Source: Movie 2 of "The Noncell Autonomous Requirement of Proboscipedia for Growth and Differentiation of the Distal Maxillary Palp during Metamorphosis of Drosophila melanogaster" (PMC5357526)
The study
The authors ask how the HOX protein Proboscipedia (PB) acts in the development of the adult Drosophila mouthparts, in particular the maxillary palpus, during metamorphosis. They combine live imaging, genetic mosaics and RNAi.

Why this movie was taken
It is part of the basic description of mouthpart development. One living animal, mounted in halocarbon oil, is filmed by confocal microscopy from prepupa into pupa; no mutation is stated. Left, green: GFP from UbiGFP, a general marker of cells. Right, orange: YFP from a UASYFP reporter driven by pb-GAL4, used to mark the developing mouthparts. The driver is also known to be active elsewhere, including larval salivary glands, legs and wings. Anterior is at the top. The label "<mx" marks the maxillary palpus. Frames were taken about every 2.5 min. The printed clock (h:min:s) counts relative to head eversion, the boundary between the prepupal and next stage: BHE is before, AHE after, running from 08:35:00 BHE to 19:22:30 AHE. No scale is given.

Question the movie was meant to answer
Where and when is the pb-GAL4 reporter seen during metamorphosis, and how do the marked tissues change over time?

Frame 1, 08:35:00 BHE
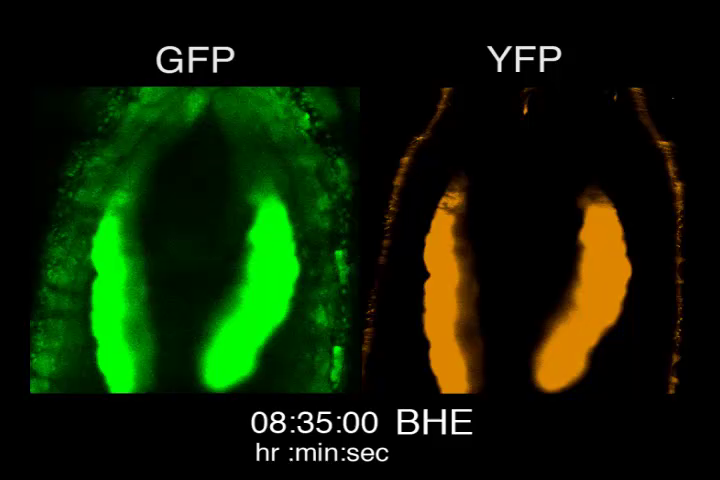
The animal is a prepupa, still internally larval in places, whose adult head has not yet turned outward. In Drosophila, adult mouthparts come from imaginal discs: the labial discs build the proboscis, and part of each eye-antennal disc builds the maxillary palp. Ecdysone pulses drive these discs to evert and fuse while obsolete larval tissues die. At head eversion, muscular contraction and hydrostatic pressure push the head out of the thorax. PB, a HOX transcription factor, specifies mouthpart identity. Here pb-GAL4 drives YFP, so the movie follows where the driver has been active, with a lag because YFP is stable, rather than PB protein itself.

Eight and a half hours before eversion, the strongest YFP comes from two long organs flanking the midline, almost certainly the larval salivary glands, a known site of driver activity. Their scalloped edges fit large polyploid secretory cells, and they dim toward their anterior ends, where the ducts would join. They are still intact. Their matching brilliance in the GFP channel is probably partly YFP bleed-through, while UbiGFP marks the weaker surrounding tissue. The thin YFP-channel outline is probably cuticle autofluorescence. No maxillary palp is recognisable yet; its precursors may be too deep or too weakly labelled to see.

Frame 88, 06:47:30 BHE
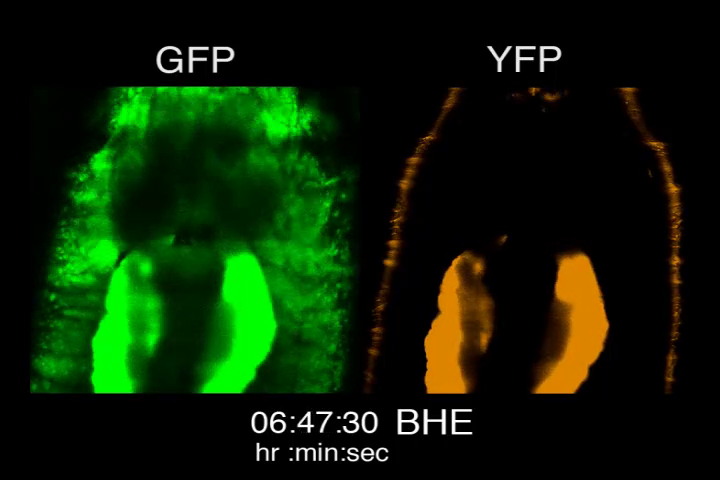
The prepupa is reorganising inside a fixed case: its internal organs are drawing backward while the outer outline stays almost in place. Both salivary glands slide steadily toward the abdomen, tips and contours together, and one blind posterior end leaves view, so they are displaced rather than shortened. In Drosophila, the body separates from the puparial cuticle around this stage and an abdominal gas bubble forms; that separation plus muscle contraction probably moves the glands, though these frames do not show the force.

The glands remain intact and strongly YFP-positive, as expected if the late-prepupal ecdysone pulse, which in other work triggers their death, has not yet acted. A weaker, patchy YFP strip grows clearer beside one gland. It could be deeper gland cells or adjoining tissue, perhaps an imaginal disc.

UbiGFP tissue becomes more distinct, with a transverse boundary just ahead of the glands; its rather abrupt brightening could reflect refocusing or gain, not new expression. A tiny YFP spot near the midline is too ambiguous to call a mouthpart, and no palp is recognisable.

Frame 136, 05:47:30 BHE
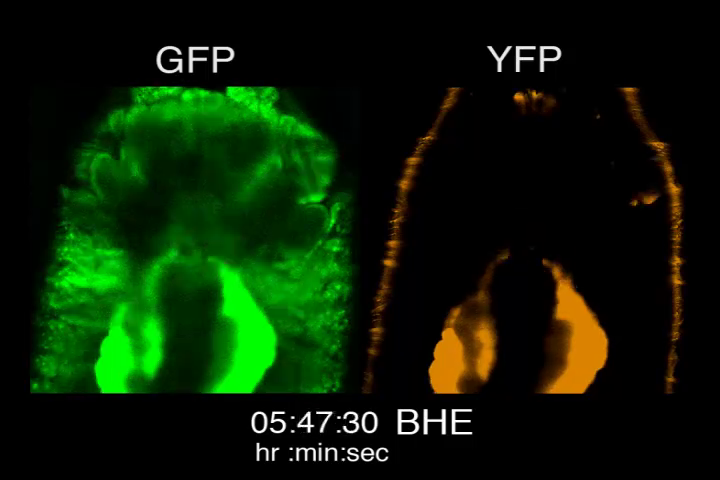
The thoracic imaginal discs are probably everting, building adult appendages inside the still-larval case. Over the hour, UbiGFP tissue along both flanks changes from a ragged margin into smooth-edged lobes and folds, starting at one shoulder and then on both sides. In Drosophila, leg and wing discs turn outward at about this stage through cell-shape change, rearrangement and opening of the peripodial epithelium. A late YFP patch on one fold would fit known driver activity in legs or wings, although tissue moving into focus could also reveal it.

The salivary glands remain intact and bright. Their wholesale backward slide has largely given way to reshaping or tilting: their fronts now taper into thin YFP-positive strands converging on the midline, probably the duct-side ends. The earlier midline spot lies on this path, so it more likely belonged to gland or duct than mouthpart.

A paired, fan-like YFP cluster at the anterior midline becomes clearer. It could be labial-disc tissue or autofluorescent larval mouthparts; no maxillary palp is identifiable.

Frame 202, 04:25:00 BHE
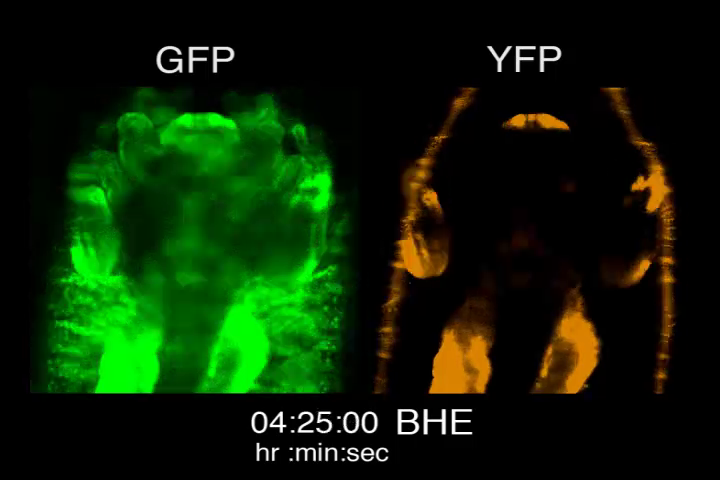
The prepupa is now shaping its adult appendages on a large scale. On each flank a YFP-positive patch, first seen on one side and then on both, lengthens backward into a smooth, round-tipped sac that nearly reaches the level of the glands. The pairing and steady extension make these everting thoracic appendages, probably wings, though legs are possible. In other work, such discs elongate by cell-shape change and rearrangement more than by division; single cells are not resolved here.

At the anterior midline, the fan-like cluster becomes two rounded swellings that broaden into a nearly continuous YFP-positive cap with a faint midline seam. This favours labial discs meeting to form the proboscis, and weakens the autofluorescent-mouthpart alternative. The cap shifts backward as tissue withdraws from the front of the case. Lobes beside it carry UbiGFP but little YFP; they could be eye-antennal or leg tissue, and no maxillary palp is identifiable.

The salivary glands shift further back, and their duct-side strands fade from view, but their bodies stay intact and bright, with no sign of histolysis.

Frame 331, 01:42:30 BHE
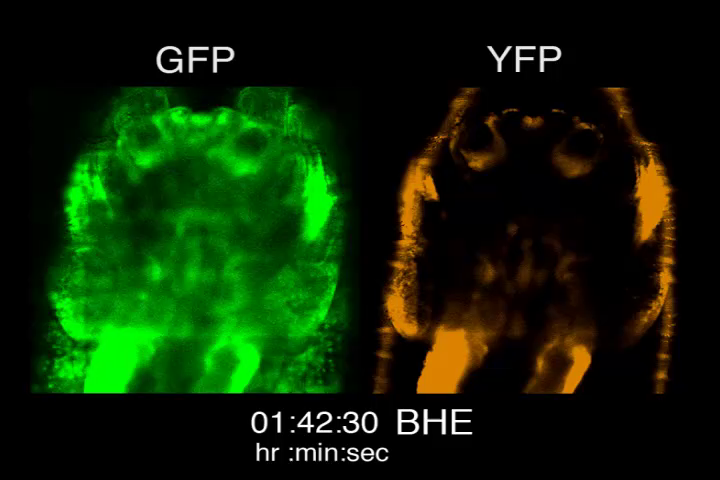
The prepupa is spreading its thoracic appendages while new paired YFP-positive tissue emerges at the head end. The flank sacs extend backward mostly in the first hour, then settle into long, flattened lobes reaching the fronts of the glands. That position strengthens the wing interpretation, and their speckled YFP may reflect uneven driver activity or a glancing section through a thin epithelium.

At the anterior midline, the YFP cap shrinks to small spots. This could be labial tissue folding or moving out of focus, so it need not mean that the driver has switched off. From about 3 h BHE, two dark-centred cups gain YFP just behind it, matching hollow outlines in UbiGFP. They could be eye-antennal tissue, including palp precursors, or leg tissue in section; the palp is not yet identifiable.

Faint, roughly paired YFP patches also strengthen in the central thorax, perhaps legs or nervous tissue. Only one salivary gland still recedes, and it shows less filled signal, probably its lumen or a tilted section; the front of the other holds its level, so the joint backward slide has ended. Neither shows clear histolysis.

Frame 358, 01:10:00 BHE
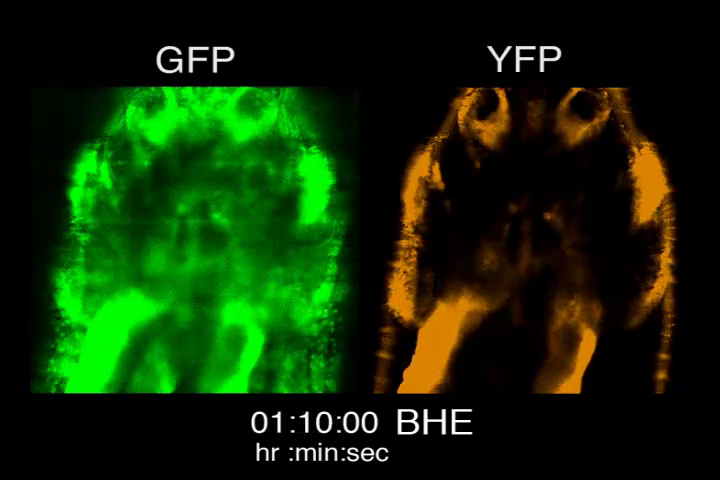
The prepupa reverses its earlier internal drift: its organs begin to move toward the head at about 1:35 BHE, an hour and a half before eversion. The paired cups and both salivary-gland fronts set off together and keep advancing to the end of the interval. The cups travel furthest and reach the anterior edge of view. The flank lobes, probably wings, start slightly later and move only about half as far as the gland fronts, and the case does not move, so this is not simply the whole animal sliding. Graded displacement of soft contents would fit pressure from behind, perhaps abdominal contraction, but no force or contraction is visible.

The cups stay paired and hollow, and their YFP-positive rims look more complete. That could reflect reporter accumulation or a changed section through them; eye-antennal or leg tissue both remain possible, and no palp can be assigned. Between them, the labial candidate's midline spots give way to a faint YFP trace as UbiGFP-positive folds move forward, which favours displacement or refocusing over driver shutdown.

The glands remain bright and well outlined. One keeps its hollow appearance as it moves, again without clear histolysis.

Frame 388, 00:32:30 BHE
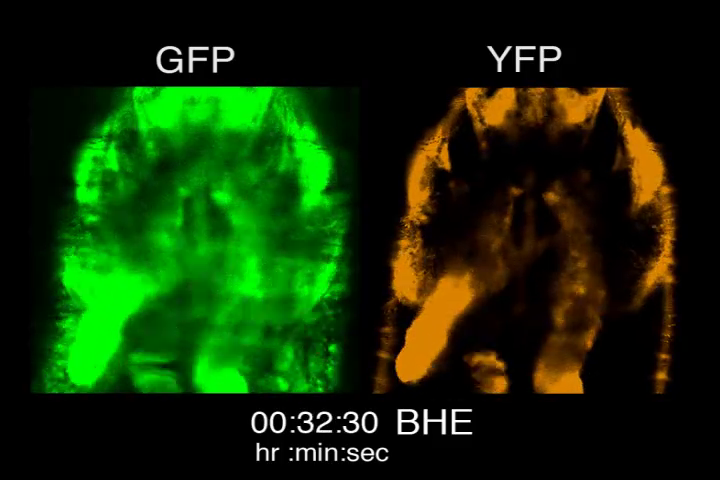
The prepupa's contents keep moving headward as eversion approaches, mostly before about 50 min BHE. Salivary glands, cups and flank lobes now advance by similar amounts, so the movement has spread from the inner organs to the everted appendages. As one gland advances, its rounded blind end enters view for the first time, by about 57 min BHE. It then wavers rather than advancing steadily, which would fit intermittent contraction, though no muscle is visible.

The other gland loses its bright wall from view while a mottled YFP strip extends forward from it toward the central thoracic spots. Tilting or refocusing is likelier than histolysis, which in other work follows head eversion by hours. This path suggests that some of the central signal I called leg or nervous tissue may belong to gland or duct. A banded structure shifting between the glands could be gut or folded gland.

The anterior cups advance until mainly their YFP-positive rear parts remain in view, and UbiGFP tissue packs the front. This fits head tissue gathering before eversion, but no palp is identifiable.

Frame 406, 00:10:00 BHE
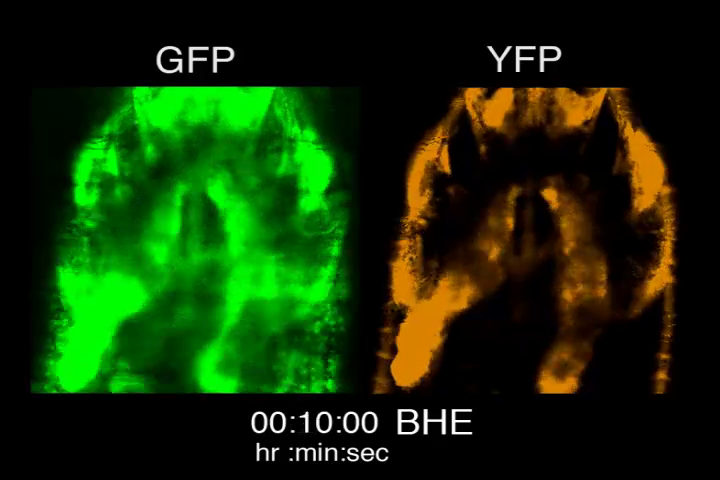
The prepupa has paused its headward shift just before eversion: the anterior cups and flank lobes barely move, so the head is still inside. Its deep organs remain mobile, however. The soft body between the glands repeatedly enters and leaves view within minutes, changing from banded to rounded and back. That suggests gut or a gland fold pushed about by intermittent contractions, and its banding may partly record movement during the scan rather than real segments.

The fully visible salivary gland slips slightly back and outward while its YFP-positive body narrows, probably by tilting. The other develops a dark centre near the edge of view, consistent with a lumen in section. Both still have coherent outlines, with no clear histolysis.

Two UbiGFP- and YFP-positive arms beside the midline become more distinct, converging forward and reaching back toward the glands. This strengthens a gland or duct-side identity, although legs are not excluded; movement into focus could explain the brightening. No palp is identifiable.

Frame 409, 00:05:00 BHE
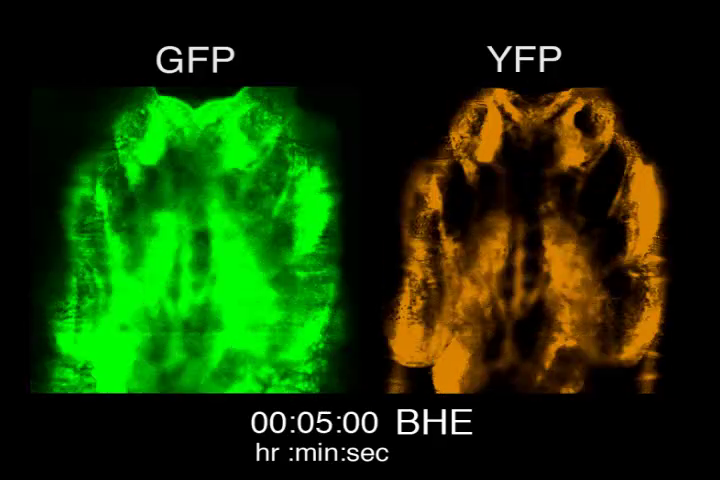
The prepupa is now pulling its whole body backward inside the case, the step that makes room for the head. Within five minutes the cups, flank lobes and fully visible salivary gland all shift toward the abdomen, exposing a notched anterior margin with an empty gap ahead. Cups and lobes move by similar amounts, so this is mainly displacement rather than sudden appendage growth. In blow flies, gas moving to the front forces the pupa backward until there is space for the head, helped by muscle contraction (PMC5319339). Neither bubble nor muscle is identifiable here, but streaky flank signal suggests movement during the scan.

The head has not visibly everted. The cups, one still dark-centred, now show rear extensions, but no palp can be assigned.

The arms beside the midline become broad, UbiGFP- and YFP-positive bands around thin lengthwise strands. This fast change must be tissue moving into view, not new expression. The forward ends of the glands remain a good candidate: the arms led back to the glands, and in another animal of this study with pb-GAL4-driven label the glands form two such parallel bands just before eversion. Legs or other thoracic tissue are not excluded.

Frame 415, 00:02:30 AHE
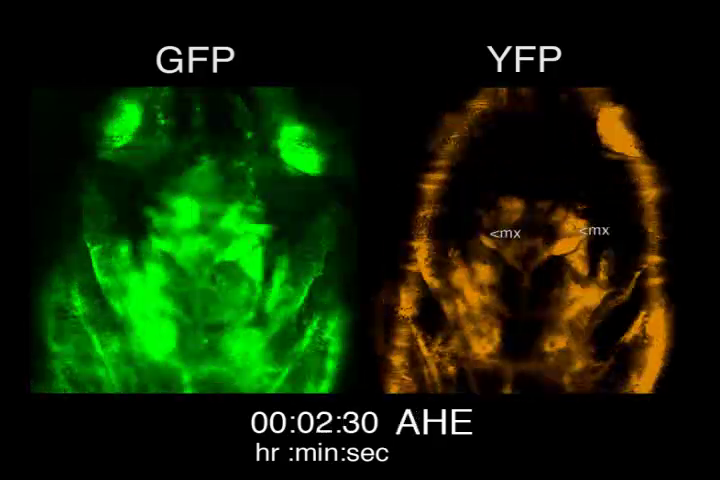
The animal has everted its head and is now a pupa. Little moved in the first half of this interval, so the rearrangement was abrupt, within about five minutes. That speed points to mechanical displacement rather than growth or new transcription; in Drosophila, abdominal contraction pushes blood forward and inflates the head sac.

The anterior cups and notched margin are gone, and a broad, largely YFP-negative region now lies ahead of the labelled tissue, probably the everted head and space around it. Behind it, both maxillary palps can be assigned for the first time from the mx labels: small YFP-positive lobes either side of a V-shaped midline structure, probably labial tissue of the proboscis. One palp is brighter, perhaps from tilt. Their immediate YFP signal implies that the driver was active before eversion, but the cups cannot be traced into them.

The flank appendages now lie further back, as oblique folds, probably wings and legs. The glands are no longer recognisable, most likely displaced rather than destroyed; in another animal of this study, followed with pb-GAL4-driven label, they are carried forward toward the head at this same moment. The paired anterior ovals in UbiGFP remain unidentified.

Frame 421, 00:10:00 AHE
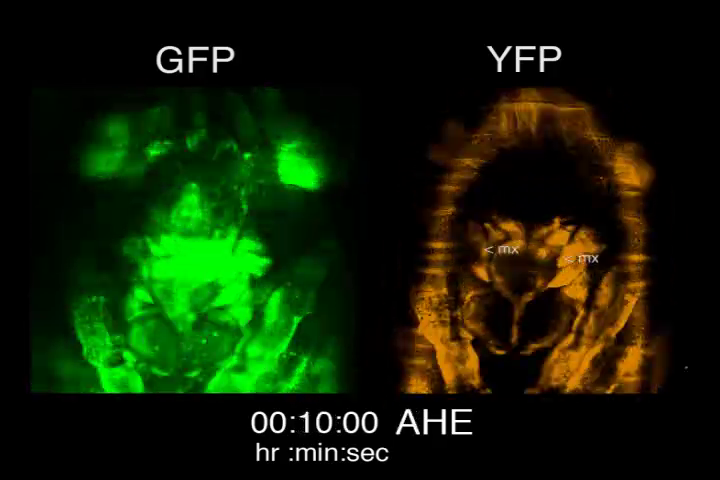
The new pupa is still settling mechanically after eversion, and its mouthparts move backward together, slightly at first and mostly after 5 min AHE. Both palp lobes and the V-shaped midline tissue retreat with little change in palp spacing, so this is displacement of the head complex rather than palp growth. Residual abdominal contractions and redistributed blood could drive it, though neither is visible. The case outline changes at the front too, so part of the change is a shifted optical section.

The dimmer palp now shows as a clearer YFP-positive lobe, too quickly for new reporter synthesis; this supports tilt as the cause of the earlier asymmetry. The midline V gains a distinct stem running back between two rounded, dark-centred areas with YFP-positive rims. These may be proboscis lobes, or leg bases in section. Long flank appendages, probably legs and wings, now lie more clearly beside them.

UbiGFP tissue ahead of the palps consolidates into a transverse mass with a midline cone, largely YFP-negative at its tip, so the driver does not mark all head tissue. One unidentified anterior oval fades, probably by leaving focus.

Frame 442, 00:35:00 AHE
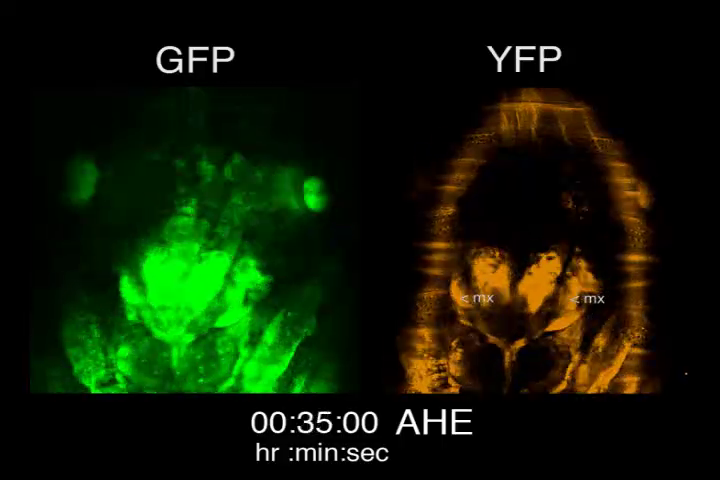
The pupa is still settling inside its case, and two strongly labelled lobes now fill the middle of its newly everted head. The head complex, the midline stem and the dark-centred areas behind it all retreat in small steps, with a brief tilt at about 17 min AHE that soon partly reverses. The flank appendages also shift back, so this is mostly bodily displacement, probably driven by intermittent contractions.

Within the head, the UbiGFP-positive transverse mass becomes a tapered shield with lateral lobes set off by clefts. Its two medial lobes become strongly YFP-positive within half an hour, too fast for a reporter that must first be made. They are probably the fronts of the salivary glands coming into view after being pushed into the head: in another animal of this study with pb-GAL4-driven label, the glands can be followed forward through eversion into just such a pair. The labelled palps lie outside them, and one is now clearer as a smooth lateral crescent. The palps look more widely spaced than before, which would fit the folded epithelium opening under blood pressure; rotation or a new optical section could look the same, and growth is unlikely this fast.

Small UbiGFP-positive spots scatter through the largely YFP-negative space ahead, possibly blood or fat-body cells carried forward. The anterior ovals fluctuate and remain unidentified.

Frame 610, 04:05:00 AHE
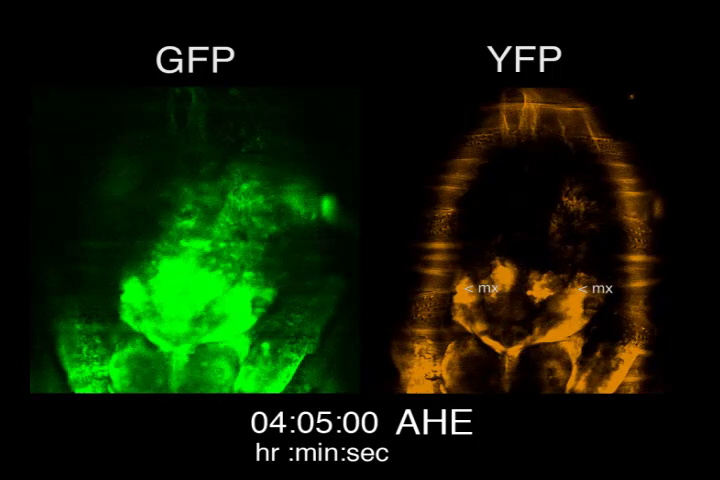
The pupa has largely stopped shifting bodily, and its strongest YFP-positive tissue is now slowly disappearing from the head. The two medial lobes keep most of their bulk past 1 h AHE, then shrink with ragged edges, mostly after 2 h, to small anterior remnants. The neighbouring palps and V-shaped tissue stay labelled, so general bleaching or driver shutdown is unlikely. This is probably the destruction of the displaced salivary glands. In other work they die by autophagy and caspase activity, and in intact pupae at room temperature their loss is complete at 21 to 23 h after puparium formation (PMC5345709), some hours after eversion. In another animal of this study, gland-derived lobes in the head fade over the same hours. Movement out of focus could contribute, since UbiGFP there stays saturated.

The palps persist beside the shrinking lobes. One becomes a compact patch and the other a broad band, both joined to the V, which fits reporter accumulation or unfolding.

Ahead, UbiGFP-positive granular tissue spreads through the head, with a sparse YFP-positive cloud on one side. Dissociated fat-body cells entering the head are likeliest, though gland debris could contribute.

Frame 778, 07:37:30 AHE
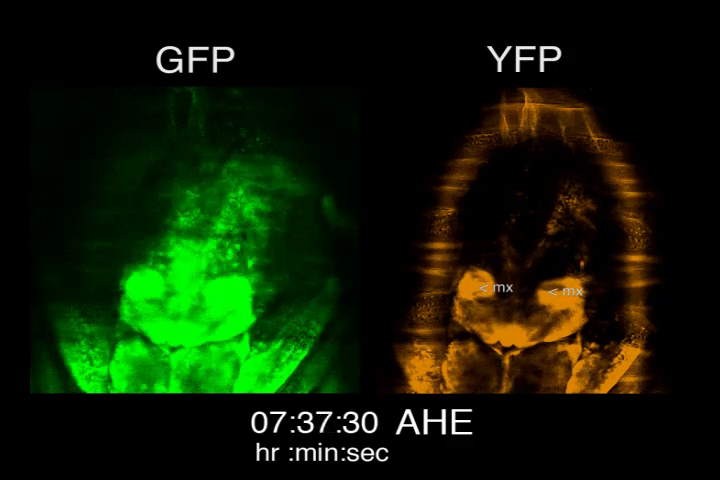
The pupa is clearing or moving away the last medial lobes while its maxillary palps take shape as separate organs. The lobes go one after the other: one fades by about 5:17 AHE, while the other briefly brightens and appears to join the neighbouring palp, then is gone by 7:02. UbiGFP also thins between the palps, so the tissue itself is leaving view rather than only losing its reporter. This fits dying salivary glands better than proboscis, but depth changes remain possible and no dying cells are resolved.

Both palps become rounded, strongly YFP-positive lobes with a cleft behind them. Their epithelium is probably folding outward and rearranging, helped by the removal of overlying tissue. Behind them, the thin V gradually thickens into a broad YFP-positive band with a scalloped midline edge, probably labial tissue expanding or unfolding into the proboscis. Hours of change would also allow new YFP to accumulate.

The granular cloud persists, and faint strands now converge from it toward the mouthparts; their identity is uncertain.

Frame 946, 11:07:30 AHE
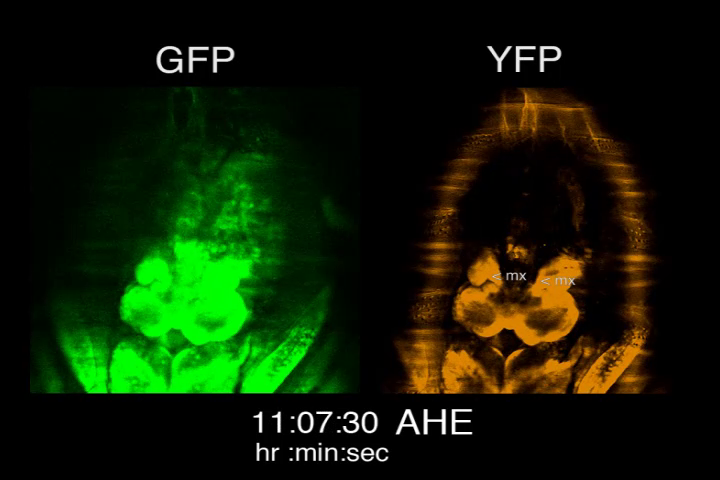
The pupa is now sculpting its mouthparts into discrete organs, gradually rather than by bodily jumps. The broad YFP-positive band behind the palps becomes two rounded lobes with bright rims and dim centres, joined by a narrowing midline bridge as its rear notch deepens. This strengthens the labial reading: the fused discs are probably forming the paired labellar lobes of the proboscis, and the dim centres could be lumens or obliquely cut epithelium.

The maxillary palps project further forward. One narrows at its base and becomes oval, with a cleft separating it from the labial lobe; the other lengthens obliquely outward but stays broadly joined. Epithelial folding and cell rearrangement probably drive this, though cells are not resolved and tilt could explain the asymmetry.

UbiGFP-rich, mostly YFP-poor tissue persists between the palps, where a small YFP-positive cluster appears late; its identity is uncertain. The granular YFP cloud thins, by dispersal, clearance or loss of focus. Behind the proboscis, the probable leg bases round off and part at the midline, opening a gap.

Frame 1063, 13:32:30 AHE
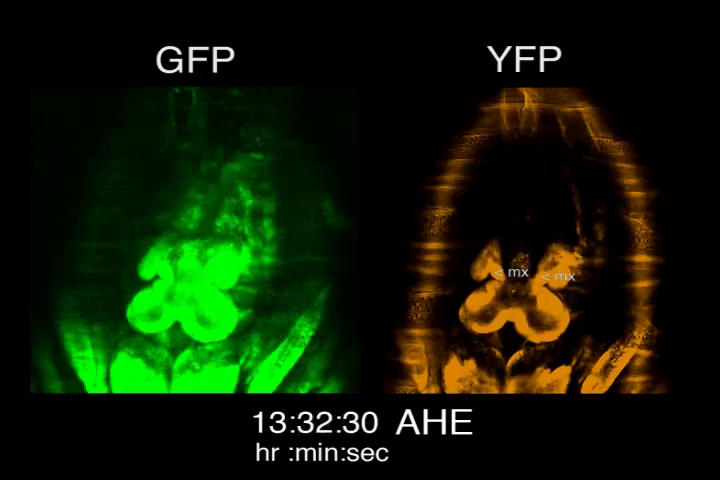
The pupa is compacting its mouthparts and separating the palps from the proboscis. The second maxillary palp, broadly joined until now, gains a lateral cleft against its labial lobe, clear by about 12:20 AHE, and keeps only a medial connection. The first palp tapers to a blunter wedge. Persistent YFP on both sides of the cleft makes a folding or narrowing epithelial boundary likelier than reporter loss.

The labial lobes become smoother and draw in steadily, losing about a tenth of their overall width, while their midline notch deepens and their dim centres shrink toward thicker-looking rims. This fits a folded epithelium drawing together through cell-shape change and rearrangement, and strengthens the labellar interpretation. Detachment from the pupal cuticle, which begins at roughly this age in other work, could allow such shrinkage, but it is not visible. A shifted section is a weaker explanation, because the width falls gradually and without jumps.

Behind them, the probable leg bases lose their forward rims from view and the gap widens. The small midline YFP cluster fluctuates and weakens, while UbiGFP-rich tissue persists there, so it is not simply an emptied space.

